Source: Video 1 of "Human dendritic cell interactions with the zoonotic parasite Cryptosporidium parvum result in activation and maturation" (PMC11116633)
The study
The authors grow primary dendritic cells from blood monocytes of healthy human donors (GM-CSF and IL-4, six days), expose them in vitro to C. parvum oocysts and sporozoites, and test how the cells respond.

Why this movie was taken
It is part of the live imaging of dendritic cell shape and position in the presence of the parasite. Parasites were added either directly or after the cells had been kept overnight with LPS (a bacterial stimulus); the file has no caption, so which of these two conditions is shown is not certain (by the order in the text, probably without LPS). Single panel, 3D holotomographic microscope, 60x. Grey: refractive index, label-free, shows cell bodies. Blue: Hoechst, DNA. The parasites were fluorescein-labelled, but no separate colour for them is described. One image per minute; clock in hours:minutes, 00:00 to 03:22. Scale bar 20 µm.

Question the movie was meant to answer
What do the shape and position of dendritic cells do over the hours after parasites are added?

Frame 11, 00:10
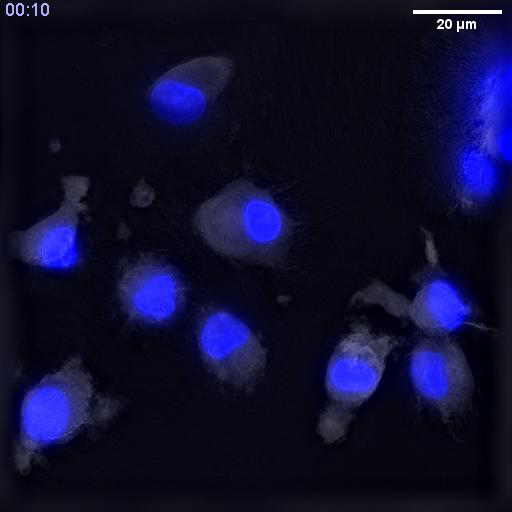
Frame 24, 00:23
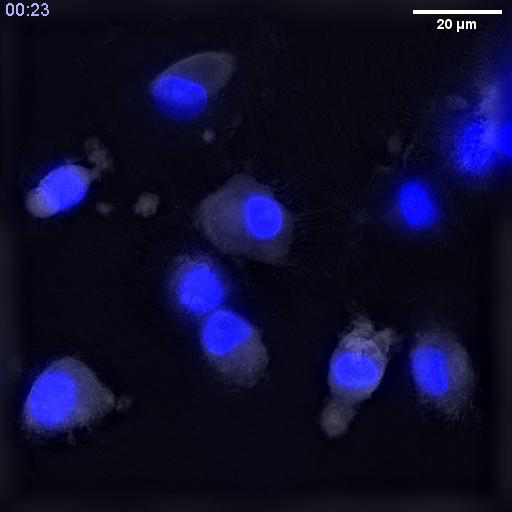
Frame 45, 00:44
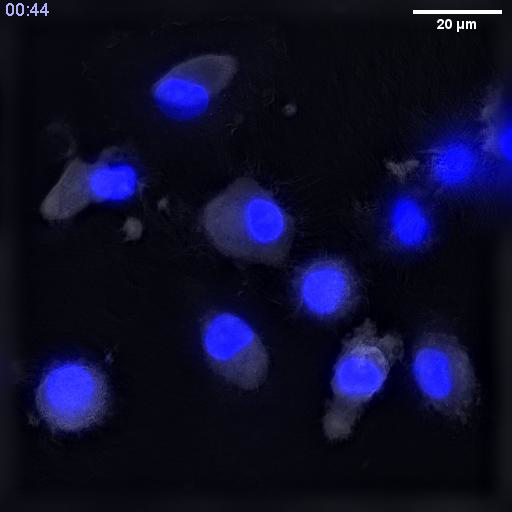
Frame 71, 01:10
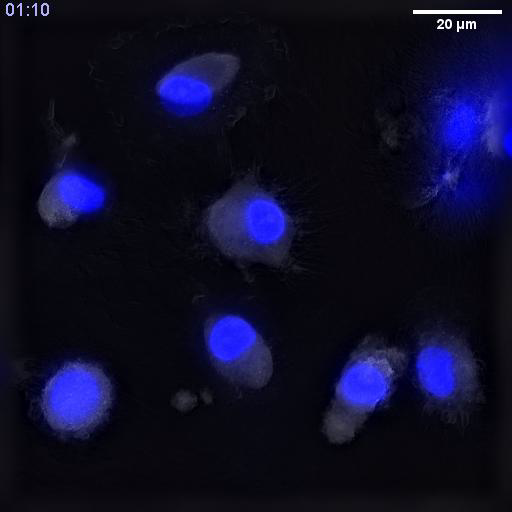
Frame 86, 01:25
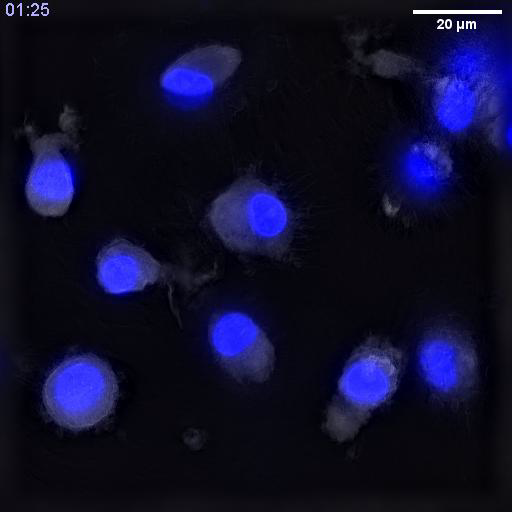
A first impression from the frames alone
The Hoechst-bearing sliver outruns and diverges from nearby drifting bodies. Seen: between about 00:44 and 00:51 the sliver covers roughly 55 µm. The rough body nearby moves only about 12 µm, on a clearly different heading. My notes assigned the sliver's motion to shared flow because a rounded cell later left along a similar heading, but a uniform surface current does not fit this neighbour. Inference: the sliver was higher in a sheared flow, the rough body was partly stuck, or the sliver moved itself. Established: sporozoites are motile by gliding, and one image per minute would hide bursts and circles.

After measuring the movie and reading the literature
A DNA-bearing speck drifts faster than its neighbours
A tiny DNA-stained speck crosses the field faster than nearby debris, but two of five other tracked bodies moved at similar speed for part of the time, so uneven drift is the likeliest cause, though steady self-movement could not be tested.

The tests that would settle the cause cannot be run on this file: there is no depth, no parasite label, no motility inhibitor and no flow map where the sliver is. What follows separates what is seen from what is inferred.

Seen. A 2-4 µm body with blue signal is visible in frames 41-57 except 44. Blue is present in 16 of 16 positions, against 0/9, 0/8 and 0/7 for three debris bodies. It does not leave the lower-left cell: it appears above that cell and passes its side. It travels 94.7 µm in 16 minutes. In frames 45-51 it moves 47.0 µm at 22°, while the rough body moves 10.2 µm at 68° and its partner 8.1 µm at 85°. The reported contrast is real, and stationary cells barely shift.

Also seen: 2 of 5 other tracked bodies match its speed for part of the time. A round particle moves 39.2 µm in frames 43-51 (sliver 48.7), and one detached dendritic cell moves 27.1 µm in frames 53-56 (sliver 22.0). Neither is a proven inert tracer: the particle has weak blue in 14 of 17 positions, and the cell may crawl.

Against a shared flow: the particle stalls in frames 51-57, moving 7.2 µm while the sliver moves 39.5; headings differ by about 58° in 43-51; step synchrony is weak (r = 0.38, p = 0.08; vertical r = -0.04).

Inferred. Uneven passive flow plus Brownian motion is favoured, about 78%. With mean drift removed, the sliver's scatter is 0.11 µm²/s (95% interval 0.07-0.21), no more than heat gives a free body of this size (0.15-0.27), and steps show no persistence. Changing contrast and orientation suggest tumbling in depth. The slow rough body scatters far less (0.012), as expected near glass. Simulation shows these tests would usually catch extra motion of 0.2 µm/s or more, by persistence or by scatter, but are weak at 0.1 µm/s and blind to steady straight motion, which looks like drift. Gliding is therefore unlikely, not excluded.

The first reader was right that a uniform current does not fit. Sheared flow and a partly stuck neighbour are plausible; self-movement is not needed.

Video 2 has one ring-like particle drifting 54 µm in 20 minutes. The paper plots only dendritic cell paths (Figure 1D). Floating in such dishes is known (PMC6706139). Whether drift contributes to the paper's cell tracks is a question raised by one cell, not a finding.

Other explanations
Self-moving sporozoite: about 8%. For: blue in 16/16 positions, small and elongated; Figure 4C shows sporozoites as short rods; faster than all three debris bodies. Against: 0.1 µm/s net is slow for gliding at micrometres per second (established knowledge; no C. parvum value was read); no persistence; suggested depth changes do not fit movement on glass. Steady slow motion is not excluded.
Two objects linked across the gap at frame 44: about 6%. Both parts carry blue and are alike in size, but the first part is only 3 positions.
Dragged by an unseen cell process: about 5%. None is visible.
Other or unresolved: about 3%. Stage drift or splicing is not supported.
Identity is separate and open: sporozoite, nuclear or apoptotic fragment, or stained debris.

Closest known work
PMC6706139 (opened, passages): nearest. Suspension cells float through an ibidi dish during live imaging unless held by agarose. Same: passive movement of unattached objects in an open dish. Differs: cells, not parasite-sized bodies; no speeds compared. What is left as new is only this one track, which is not a new phenomenon.
PMC10412601 (opened, passages): C. parvum sporozoites glide, faster than Toxoplasma tachyzoites by a cited study; no speed value in the passages read. No dendritic cells.
PMC9111948 (search abstract only): gliding sporozoites shed GP900 trails; not testable here.
PMC11116633 (source, opened): no report of the sliver.

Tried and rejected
Automatic linking over whole movies: rejected, it joined cell edges and unrelated objects, so there is no flow map. Nearest-peak tracker: failed for T, B and R; hand-seeded refined tracks used instead. Step synchrony with T: inconclusive (p = 0.08). Mean squared displacement rises nearly with time squared for both sliver and T, so it cannot separate steady drift from steady self-motion. My earlier suggestion that crosstalk explains the blue is weakened: grey-bright B gives 0/9. My earlier claim that fast neighbours "cannot glide" is withdrawn: T may be a parasite stage and the cell may crawl.

